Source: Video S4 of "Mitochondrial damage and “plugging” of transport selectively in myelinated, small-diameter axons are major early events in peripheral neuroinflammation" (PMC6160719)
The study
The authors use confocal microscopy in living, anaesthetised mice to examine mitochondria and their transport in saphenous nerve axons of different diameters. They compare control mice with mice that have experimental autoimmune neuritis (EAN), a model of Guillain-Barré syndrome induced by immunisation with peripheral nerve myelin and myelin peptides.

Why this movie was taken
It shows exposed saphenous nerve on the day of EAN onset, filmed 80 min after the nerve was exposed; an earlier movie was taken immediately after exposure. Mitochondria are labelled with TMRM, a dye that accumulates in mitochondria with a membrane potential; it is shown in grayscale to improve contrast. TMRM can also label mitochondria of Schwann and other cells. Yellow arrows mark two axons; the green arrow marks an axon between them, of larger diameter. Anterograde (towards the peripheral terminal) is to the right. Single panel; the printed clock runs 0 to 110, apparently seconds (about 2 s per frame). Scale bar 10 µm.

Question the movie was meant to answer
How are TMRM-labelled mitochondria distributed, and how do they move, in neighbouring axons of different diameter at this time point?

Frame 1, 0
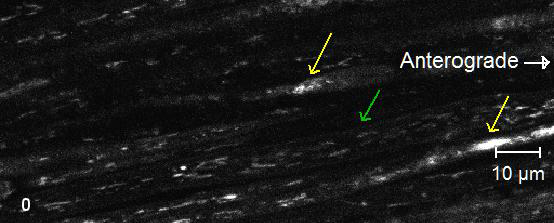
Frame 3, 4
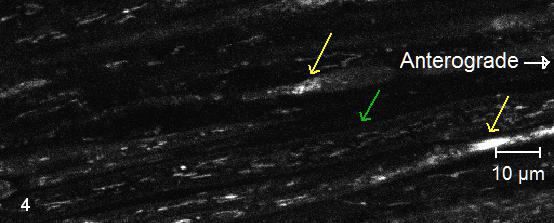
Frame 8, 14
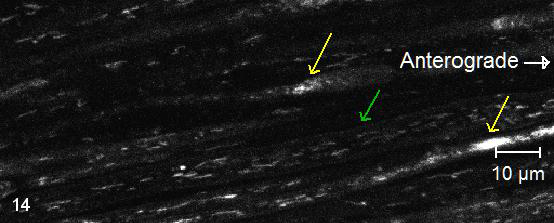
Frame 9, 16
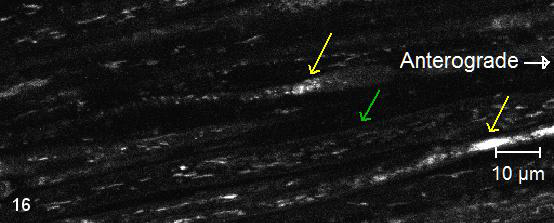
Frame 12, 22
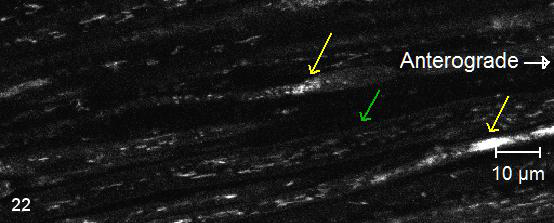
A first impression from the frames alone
Mitochondria keep arriving at the dense patch but none is seen leaving, and the saturated area grows slightly. Seen: at least four mitochondria approach the patch from the cell-body side (around clocks 22-30, 34-52, 80-96 and 96-106). Nothing can be followed across the roughly 5 µm bridge. The saturated area rose by about a fifth, mostly in the first 50 s. The notes also place its cell-body-side edge about 8 µm farther back than in the earlier movie. Inference: the patch may be a plug whose upstream face grows as still-polarised cargo joins it, so a local traffic block would come before loss of membrane potential. Saturation hides movement inside, and a small focus change could enlarge the bright area.

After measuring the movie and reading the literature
Mitochondria approach a jam; brief growth is probably focus
In one thin axon of an inflamed mouse nerve, mitochondria keep travelling towards a dense clump whose rear edge lies farther back than 80 minutes earlier, as the authors already reported, but its apparent growth during this two-minute film is probably a focus shift, and the film cannot show whether mitochondria leave it.

Three tests this finding needs cannot be run on these files: unsaturated counts of mitochondria entering and leaving, a z-stack to measure focus, and a second label for depolarised mitochondria. Everything below about the dense clump concerns one axon.

Approach is real. On the cell-body side, movement is clearly anterograde beyond a frame-shuffled control, at about 0.4 µm/s farther upstream. The earlier film of the same axon shows the same bias, and the method finds it in three of three axons in the laser-damage film. None of the four proposed entries could be followed into the saturated clump.

Absence of exits is not shown. The bridge alone gives p=0.12; bridge and second patch together lean weakly anterograde. Artificial spots show that one or two dim mitochondria would be missed.

The one-fifth growth during the film is probably focus. Most of it happens around frames 8-12. Both faces move outward by 0.3-0.4 µm, a second patch and another axon's accumulation brighten, and several unrelated regions dim as the distant field changes. Against this, the green-arrowed axon stays constant and slight outward trends remain after frame 12. I put focus at about 75%.

Across 80 minutes the lower clump's rear edge lies 40-45 px farther back. Tissue beside it moved 4-10 px, leaving about 7-9 µm, close to the reader's estimate. But only one of two accumulations behaves so: the upper one became dimmer, and its half-maximum rear edge did not move back. Different focus or contrast may contribute.

The paper already reports the main idea. It states that accumulations enlarge, mainly as anterograde polarised mitochondria join a 'road block', cites this film and shows enlargement in Fig. 2b/b'. Fig. 1 reports a further case after 40 minutes, from a different optical plane. After laser damage it describes growth mainly in the proximal direction, with distal depletion. The film's own legend says the clumps are enlarged.

The reader's added order, block before loss of membrane potential, is untested: this dye shows only polarised mitochondria, and two-colour images show depolarised ones at such a site. The nearest independent paper I opened finds mitochondria clustering beyond nodes in healthy motor axons, so a nodal origin remains possible.

Verdict: anterograde approach confirmed and already reported; growth within the film probably focus; exits and mechanism undecided. No new result remains.

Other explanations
1. True capture growth within 110 s. For: anterograde approach; weak outward trend after frame 12; green axon steady. Against: far face moves out equally; most of the rise takes 10-15 s; second patch and other axon brighten and several regions dim together. About 20%.
2. Leaky accumulation. For: weak anterograde sign in bridge plus second patch (p=0.046, one of five regions), sensitivity too low for 1-2 dim exits. Against: bridge alone p=0.12, second patch alone p=0.99. About 45%; not separable from a full block.
3. Clustering around a node of Ranvier, the bridge being the constriction. For: healthy motor axons cluster mitochondria beyond nodes; two patches flank a narrow gap. Against: largest patch is on the cell-body side; accumulations or dysfunctional mitochondria in 1% of adjuvant against 10% of EAN axons. No myelin channel in S4. About 15%.
4. Different focus, contrast or stretch between S3 and S4. For: the upper accumulation weakened while the lower strengthened, local landmarks moved 4-10 px, one poor match -22 px. Against: 40-45 px edge shift exceeds the reliable landmark shifts. About 30%.
5. More dye or higher membrane potential rather than more mitochondria: untestable with TMRM alone.

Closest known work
PMC6160719 (source, opened): nearest; same claim of anterograde polarised mitochondria joining a plug that grows towards the cell body, with depolarisation first. Left as new: only an entry/exit count and a block-first order, neither of which this movie supports.
PMC11544082 (passages opened): healthy mouse sciatic motor axons in vivo; mitochondria accumulate just beyond nodes, fed mainly by anterograde movers; no inflammation.
PMC5021937 (passages opened): EAE spinal cord; reduced mitochondrial traffic with depolarisation; no growing plug in passages read.
PMC13131845 (passages opened): model of mitochondrial jams from short, fragmented mitochondria; theory.
PMC3876979 (not opened, abstract opening only): normal transport in the same nerve.

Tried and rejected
First axon trace ran off the axon beyond about x 480, onto the scale bar; retraced. In-plane drift rejected. Uniform gain change rejected: some objects brighten, others dim, one axon is constant. A box meant for the upper accumulation lay on background; replaced in a check. My first S3-S4 estimate of 9-10 µm ignored local landmark shift; lowered to about 7-9 µm. My earlier reading of S3 as steady shrinkage was too strong: blocks run 208, 213, ... 154, 199, 131 px. Individual entries could not be followed. The p=0.046 asymmetry is not claimed as an exit.

